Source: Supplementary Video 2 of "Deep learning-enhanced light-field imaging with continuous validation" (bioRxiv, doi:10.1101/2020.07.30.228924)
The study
The authors built a microscope that records a whole volume in one light-field snapshot and also takes single light-sheet (SPIM) planes, and test a neural network (HyLFM-Net) that computes the volume from the snapshot.

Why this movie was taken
To compare, plane by plane, reconstructions of a beating heart in a living, tricaine-anaesthetised medaka hatchling (about 8 days old). Cardiomyocyte nuclei carry myl7::H2B-eGFP (light-field path) and myl7::H2A-mCherry (SPIM path). Colour shows signal intensity, not different markers. Columns: SPIM (reference), HyLFM-Net, LFD (conventional iterative light-field deconvolution). Rows: z = -40, -20, 0, 20 and 40 µm. Acquired at 56 Hz; scale bar 30 µm. The printed clock reads 8 ms in the first frame and 416 ms in the last; this span is short for the number of distinct frames, so the clock may restart. It is not stated whether the five rows were recorded in the same heartbeat.

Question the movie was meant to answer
How do nuclear positions, brightness and motion in each computed plane compare with the SPIM plane at the same depth over time?

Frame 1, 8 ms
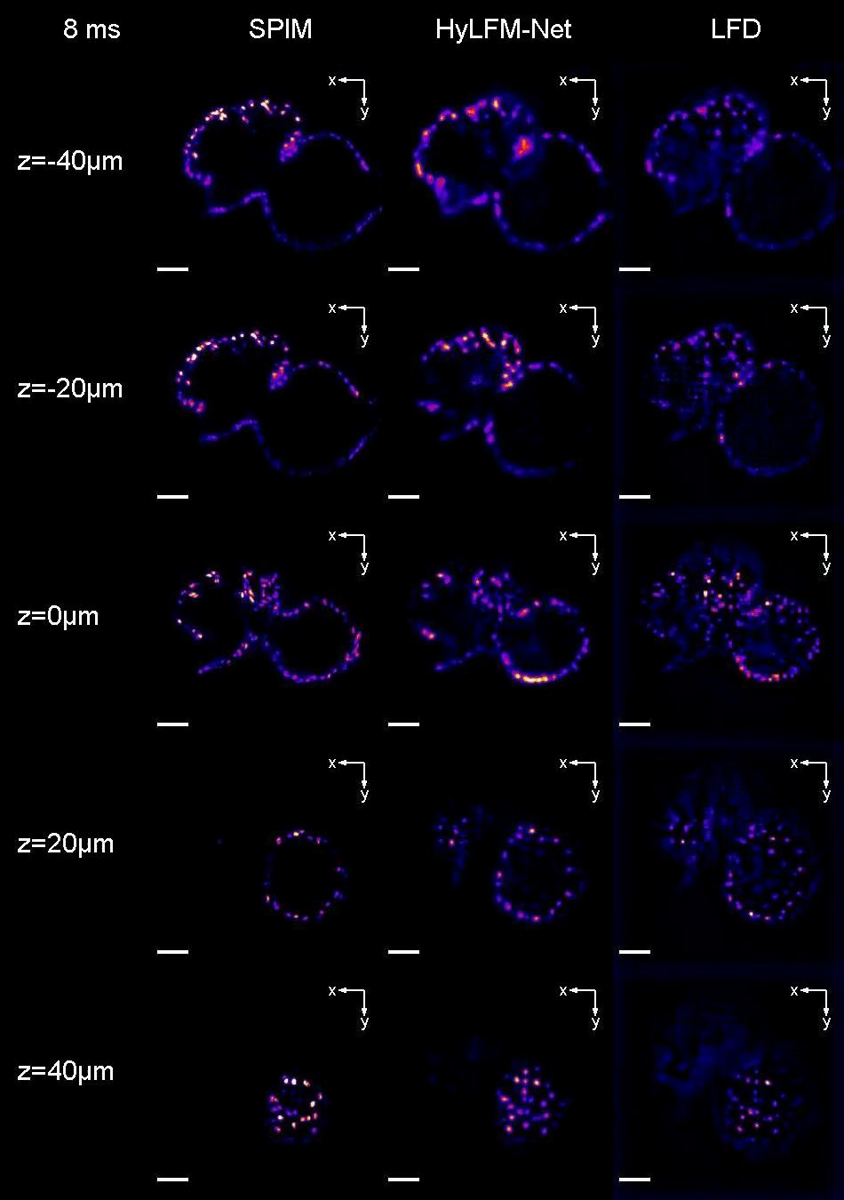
The heart of a medaka hatchling pumps blood through two chambers in series, the atrium and then the ventricle, joined by an atrioventricular canal. The myl7 promoter restricts the histone reporters to cardiomyocytes, so each spot is a muscle nucleus carried by the moving wall, while blood, endocardium and valve tissue stay dark. In fish hearts generally, a pacemaker at the venous inlet starts a wave that contracts the atrium, pauses at the canal, then contracts the ventricle. Tricaine immobilises the fish and may slow the heart. The experiment asks whether a computed volume can follow nuclei through this cycle as faithfully as the SPIM plane.

Here the rounder chamber is distended, its nuclei spaced in single file around an empty lumen, as expected of a filled, thin-walled chamber, probably the atrium. The neighbouring chamber, with brighter, more crowded nuclei, is probably the ventricle, and the cluster between them probably marks the canal. The round chamber narrows from a broad outline at -40 µm to a ring at 20 µm and a patch of wall nuclei at 40 µm. At 20 µm, LFD and, more weakly, HyLFM-Net place nuclei inside the SPIM ring, probably wall signal misassigned in depth. One frame cannot show whether either chamber is filling or emptying.

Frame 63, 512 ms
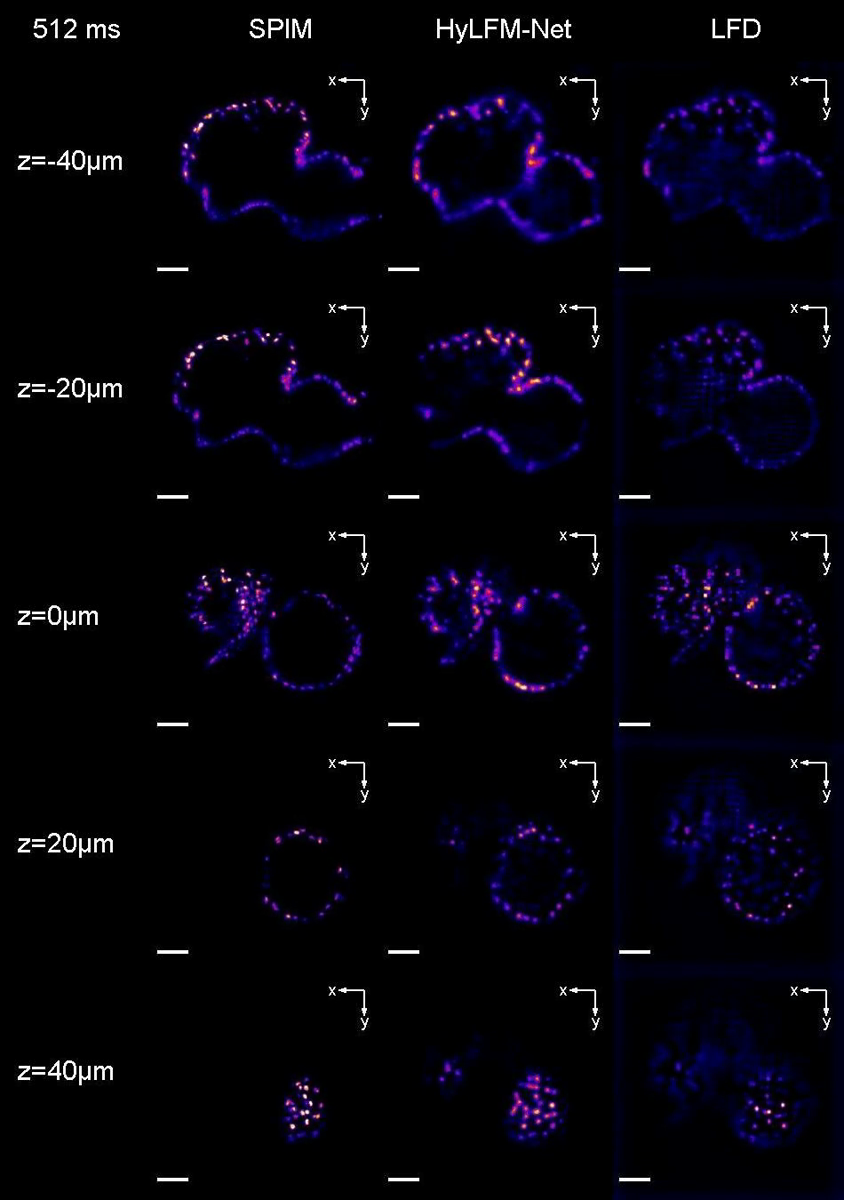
The heart has beaten repeatedly, and blood is probably shared reciprocally between its chambers. At -40 and -20 µm, the round chamber is now smaller, the chamber with brighter nuclei is broader, and the canal walls stand farther apart. This fits atrial contraction into a relaxed ventricle and strengthens the earlier identities. Between these endpoints, the ventricle alternately drew in and re-expanded, while the atrium looked fuller when the ventricle was small. Similar shapes recur about every 160 ms by the clock, though at 56 Hz the same acquisitions would span nearer 355 ms, a more plausible fish beat.

At 0 µm the order is reversed: the atrium goes from flattened to round while ventricular nuclei crowd together. The rows therefore appear to be at different phases, so chamber sizes in one frame cannot be compared directly between depths, although the atrium tapers from 20 to 40 µm at both endpoints.

HyLFM-Net follows both opposing changes, but at 40 µm it adds ventricular nuclei absent from SPIM; LFD leaves more signal inside the lumens.

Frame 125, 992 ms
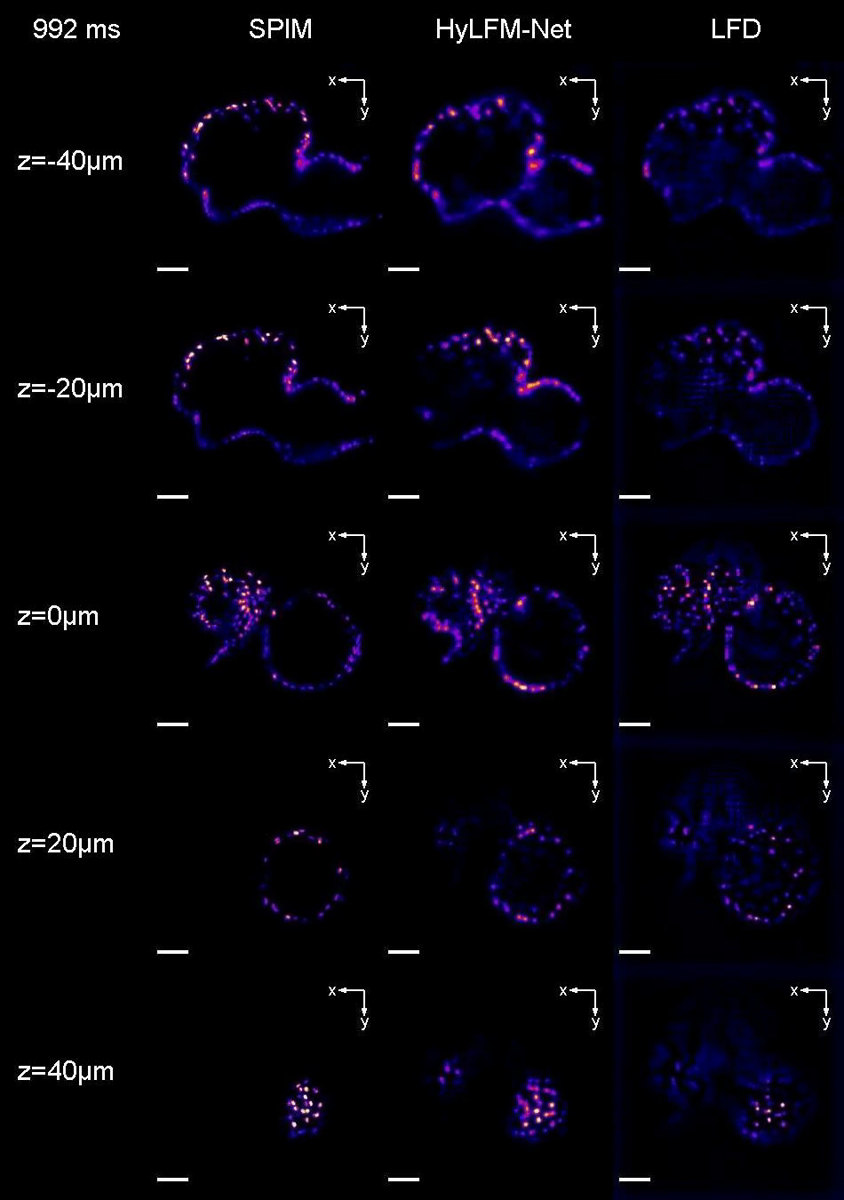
The heart completes three regular beats and returns to almost the same state, so the nuclei follow a repeating loop with no visible drift or missed beat. Each cycle lasts about 160 ms by the clock, or roughly 355 ms at 56 Hz, close to 170 beats per minute; unanaesthetised medaka embryos average about 163 at 28 °C (PMC7005164).

At -40 and -20 µm, the ventricle contracts as the atrium rounds up and the canal walls draw closer. These muscle lips still stay roughly 30 µm apart in both planes, so unlabelled valve tissue would probably have to complete any seal against backflow. The ventricle then re-expands and the atrium shrinks.

At 20 µm, ventricular nuclei enter the SPIM plane while the atrial ring is still wide, spread as it narrows, and leave as it widens again. The relaxing ventricle probably bulges into this depth, though the heart could also shift bodily. HyLFM-Net captures this entry, and LFD does so more dimly. The extra ventricular nuclei in HyLFM-Net at 40 µm also come and go with the beat, so they probably reflect real ventricular signal placed too deep.

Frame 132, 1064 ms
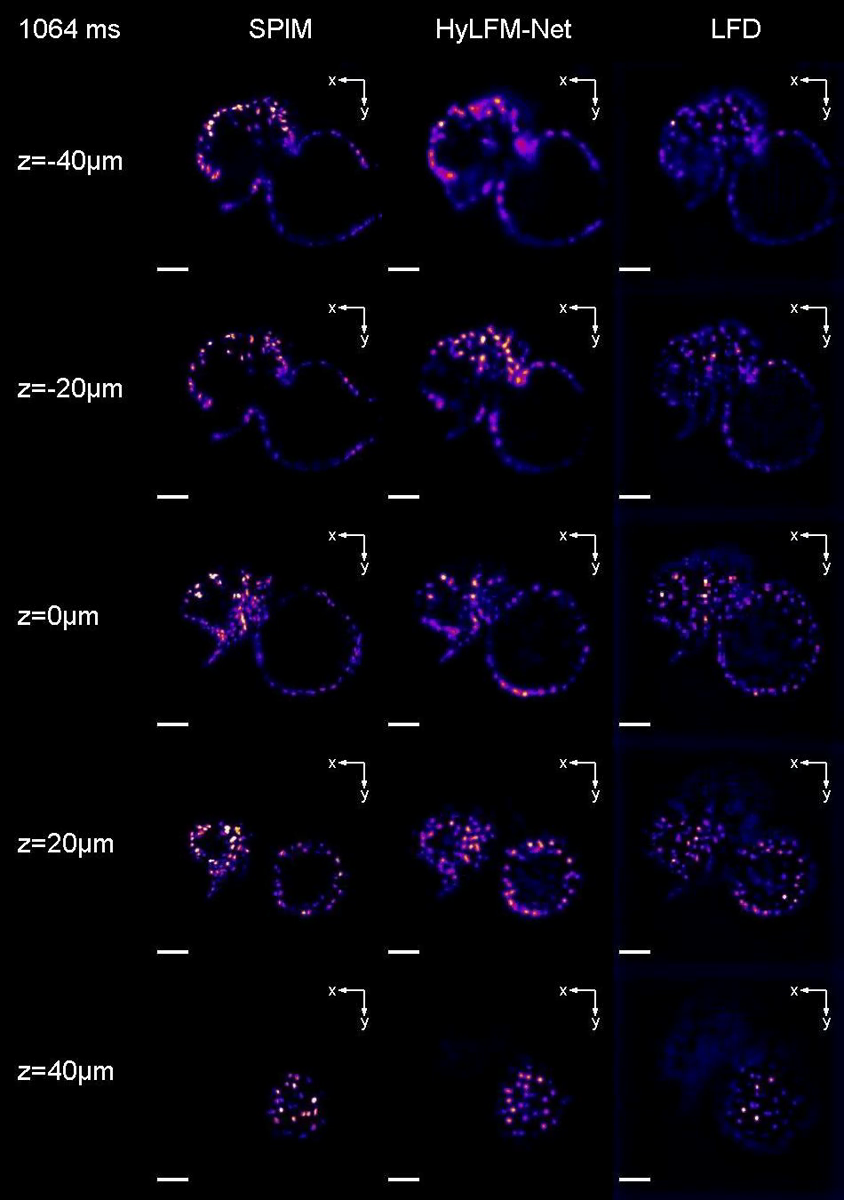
The heartbeat's sequence is now clear: the canal tightens, the ventricle ejects and the atrium refills. At -40 and -20 µm, canal nuclei bunch and its walls have drawn together by 1016 ms, when the ventricle is still broad at -20 µm and only beginning to shorten at -40 µm. The ventricle then shrinks quickly by 1040 ms and little more afterwards, as the atrium rounds up. This fits slow conduction through the canal followed by rapid spread across the ventricle, as described for other fish hearts (PMC7895799). The tail of nuclei beside a gap in the ventricular wall probably marks the outflow.

At 0 µm, the ventricle is tightest near 1016 ms, then its lumen reopens beside a still-full atrium. At 20 µm, ventricular nuclei appear by 1016 ms and spread by 1040 ms, before the atrial ring narrows at 1064 ms: ventricular relaxation probably starts filling, and atrial contraction adds to it.

HyLFM-Net preserves this order but adds nuclei across the ventricle at -20 µm; LFD leaves the atrial lumen speckled at 20 µm.

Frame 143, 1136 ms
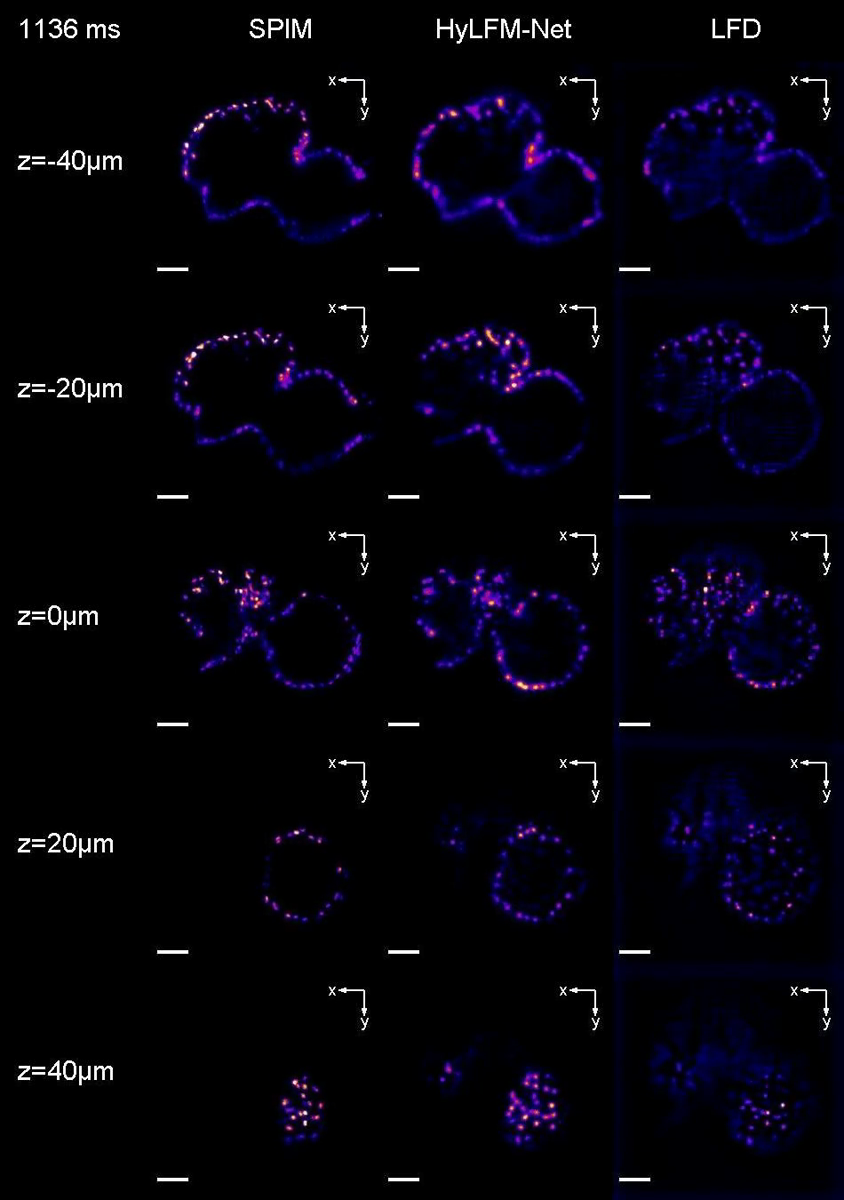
The ventricle refills in two overlapping steps, first by relaxing and then with an atrial push. At -40 and -20 µm its wall spreads outward by 1112 ms while the atrium is still large; by 1136 ms the atrium has flattened, the canal walls stand wide apart and ventricular nuclei line a broad, clear lumen. This supports the earlier idea that relaxation starts filling and atrial contraction adds to it. The gap beside the tail of nuclei closes as the ventricle fills, so it may reflect wall leaving the plane during contraction rather than a fixed outflow opening.

At 20 µm the sequence is ejection: ventricular nuclei pack together by 1088 ms, then almost all leave the plane by 1112 ms as the atrium widens. At 0 µm the atrium is smallest near 1112 ms and refilling by 1136 ms.

HyLFM-Net follows these movements but keeps nuclei inside the ventricle at -20 µm. Its extra ventricular nuclei at 40 µm return as the atrial patch narrows, probably when the filling ventricle bulges toward that depth.

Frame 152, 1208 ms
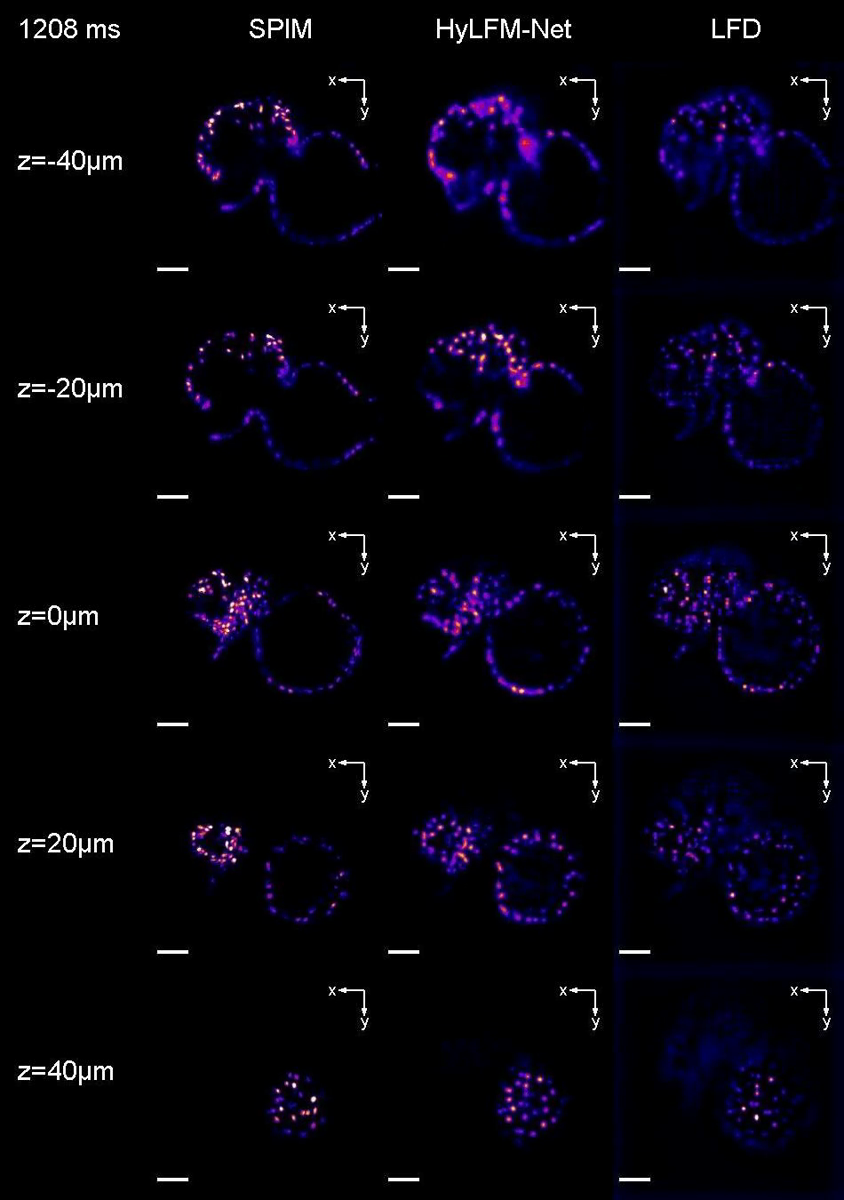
The ventricle moves from full to ejecting, and the canal leads. At -40 and -20 µm, the atrium is flattest at 1160 ms beside the broadest ventricle, while the upper canal lip, dense with nuclei, already reaches toward the opposite wall. By 1184 ms the lower lip rises and the atrium has regained most of its height; the ventricle is only slightly smaller at -20 µm but already more than half shortened at -40 µm, a row that runs slightly ahead. By 1208 ms the ventricle has drawn in, the canal is narrow and the wall gap beside the tail reopens, so the gap recurs with each contraction; whether it is outflow or wall leaving the plane remains open. Ventricular shortening probably also helps draw venous blood into the atrium.

At 20 µm the relaxing ventricle enters as a compact patch at 1184 ms, then opens into a ring around a lumen beside a still-wide atrium, supporting early filling by relaxation.

HyLFM-Net follows this entry, but blurs the contracting ventricle at -40 µm. Its extra nuclei at 40 µm fade by 1184 ms as the atrial patch widens.

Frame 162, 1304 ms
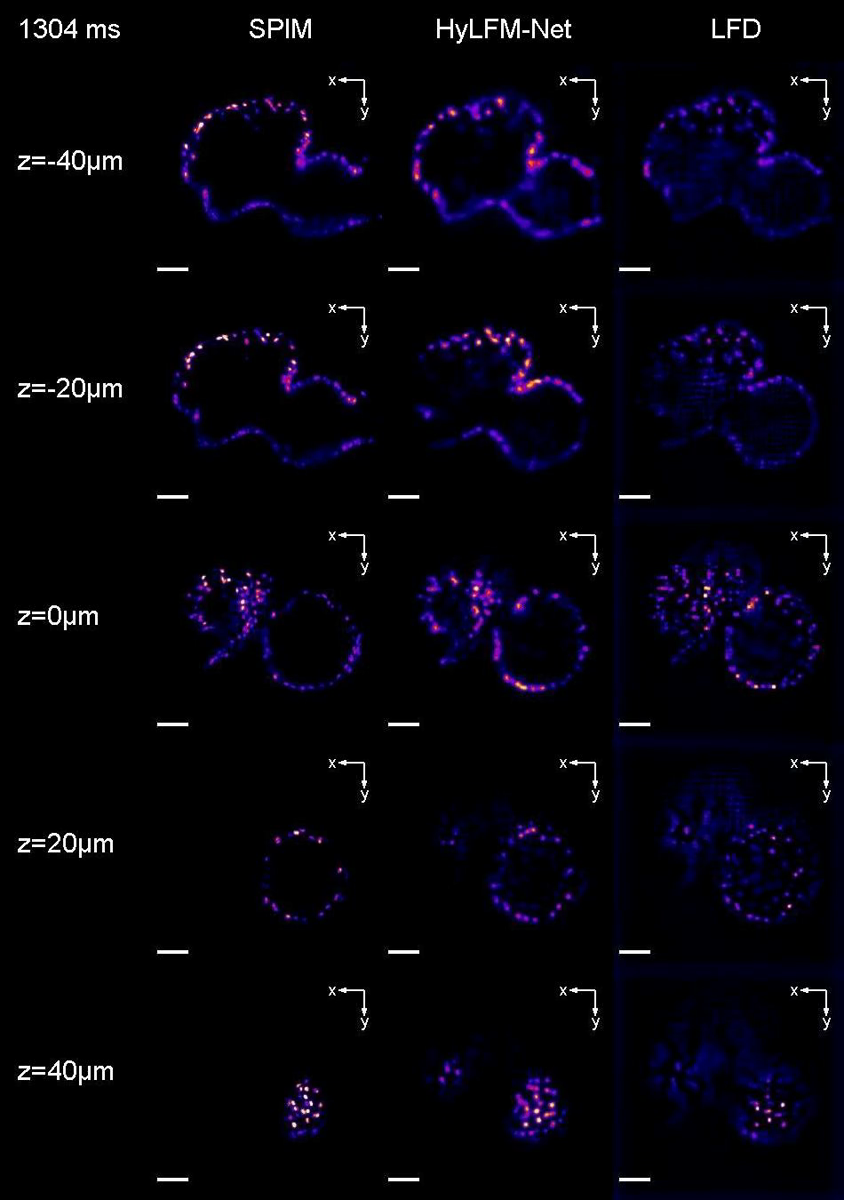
The ventricle starts relaxing well before the body of the atrium contracts, so early filling and the atrial push can be told apart, with some overlap. At -40 and -20 µm, the ventricle stays drawn in through 1232 ms, then its wall spreads outward at 1256 and 1280 ms while the atrium remains large, although its probable inlet is already narrowing by 1280 ms. Only by 1304 ms has the atrium flattened sharply and the canal opened wide onto a broad ventricle, a quick shortening that fits rapid conduction across the atrial wall. The wall gap beside the tail has largely closed by 1280 ms, so most of its closure belongs to ventricular relaxation rather than the main atrial push.

At 0 µm the atrium is smallest near 1280 ms, then round again by 1304 ms as the ventricle tightens. At 20 µm most ventricular nuclei have left by 1256 ms and the rest by 1280 ms as the atrium widens, consistent with ejection.

HyLFM-Net's ventricular outline at -40 µm sharpens as the chamber expands. At -20 µm, both computed planes keep the contracted atrium rounder than SPIM, probably mixing neighbouring depths; HyLFM-Net's extra nuclei return at 40 µm.

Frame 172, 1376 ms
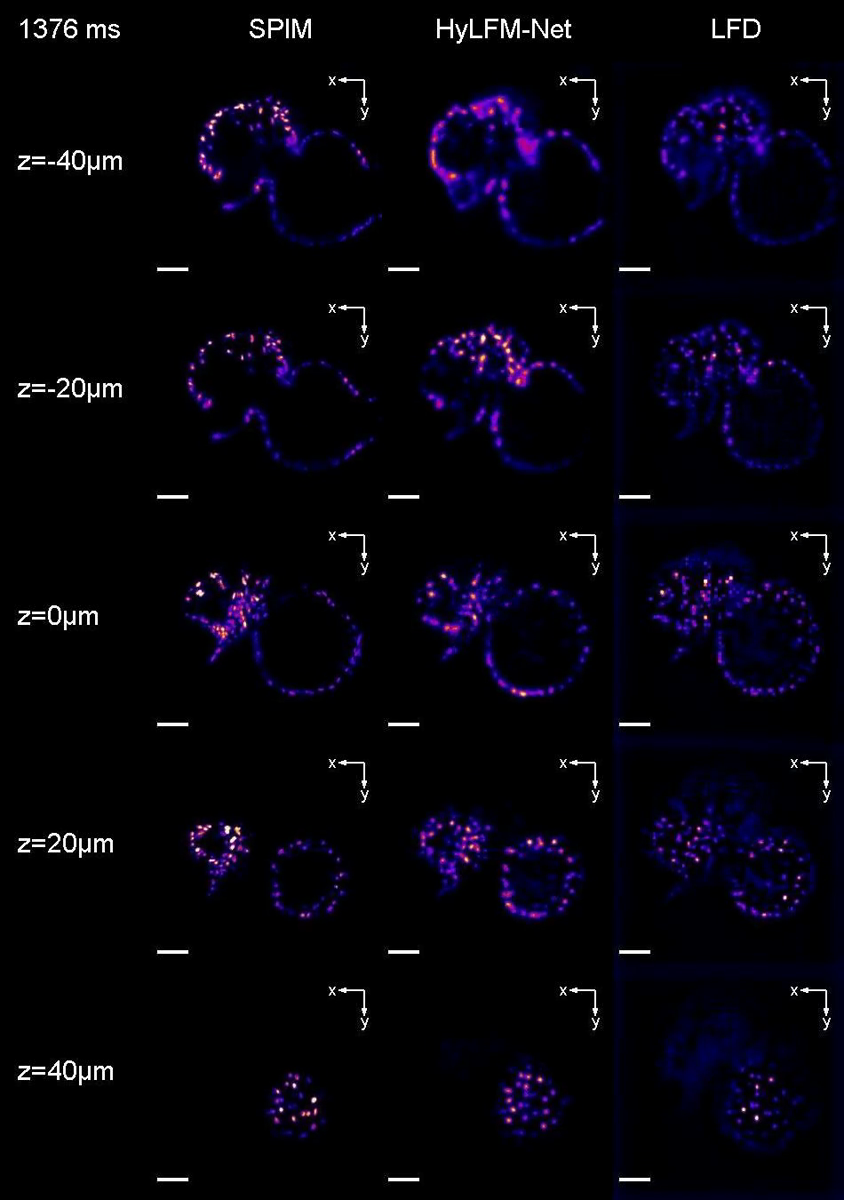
The ventricle goes from full to ejecting, with the canal muscle again leading. At -40 and -20 µm, upper-lip nuclei bunch into the opening by 1328 ms while the ventricle is still broad. By 1352 ms the ventricle has drawn in quickly, the lower lip has risen and the atrium has rounded up; afterwards the ventricle shortens only slightly more at -40 µm but keeps drawing in through 1376 ms at -20 µm.

The wall gap beside the tail reopens with this contraction. HyLFM-Net closes it at -40 µm with a faint loop absent from SPIM, weak support for wall lying just out of plane rather than a true opening.

At 0 µm the ventricle is tightest from 1328 to 1352 ms, then a small lumen opens beside a still-round atrium. At 20 µm it enters as a few nuclei and grows into a compact patch by 1352 ms beside a wide atrium; by 1376 ms it forms a larger ring and the atrium has already narrowed clearly. Relaxation again begins filling, and the atrial push joins it. HyLFM-Net tracks this entry but fills in the small ventricular lumen. Its extra nuclei at 40 µm largely vanish by 1328 ms.

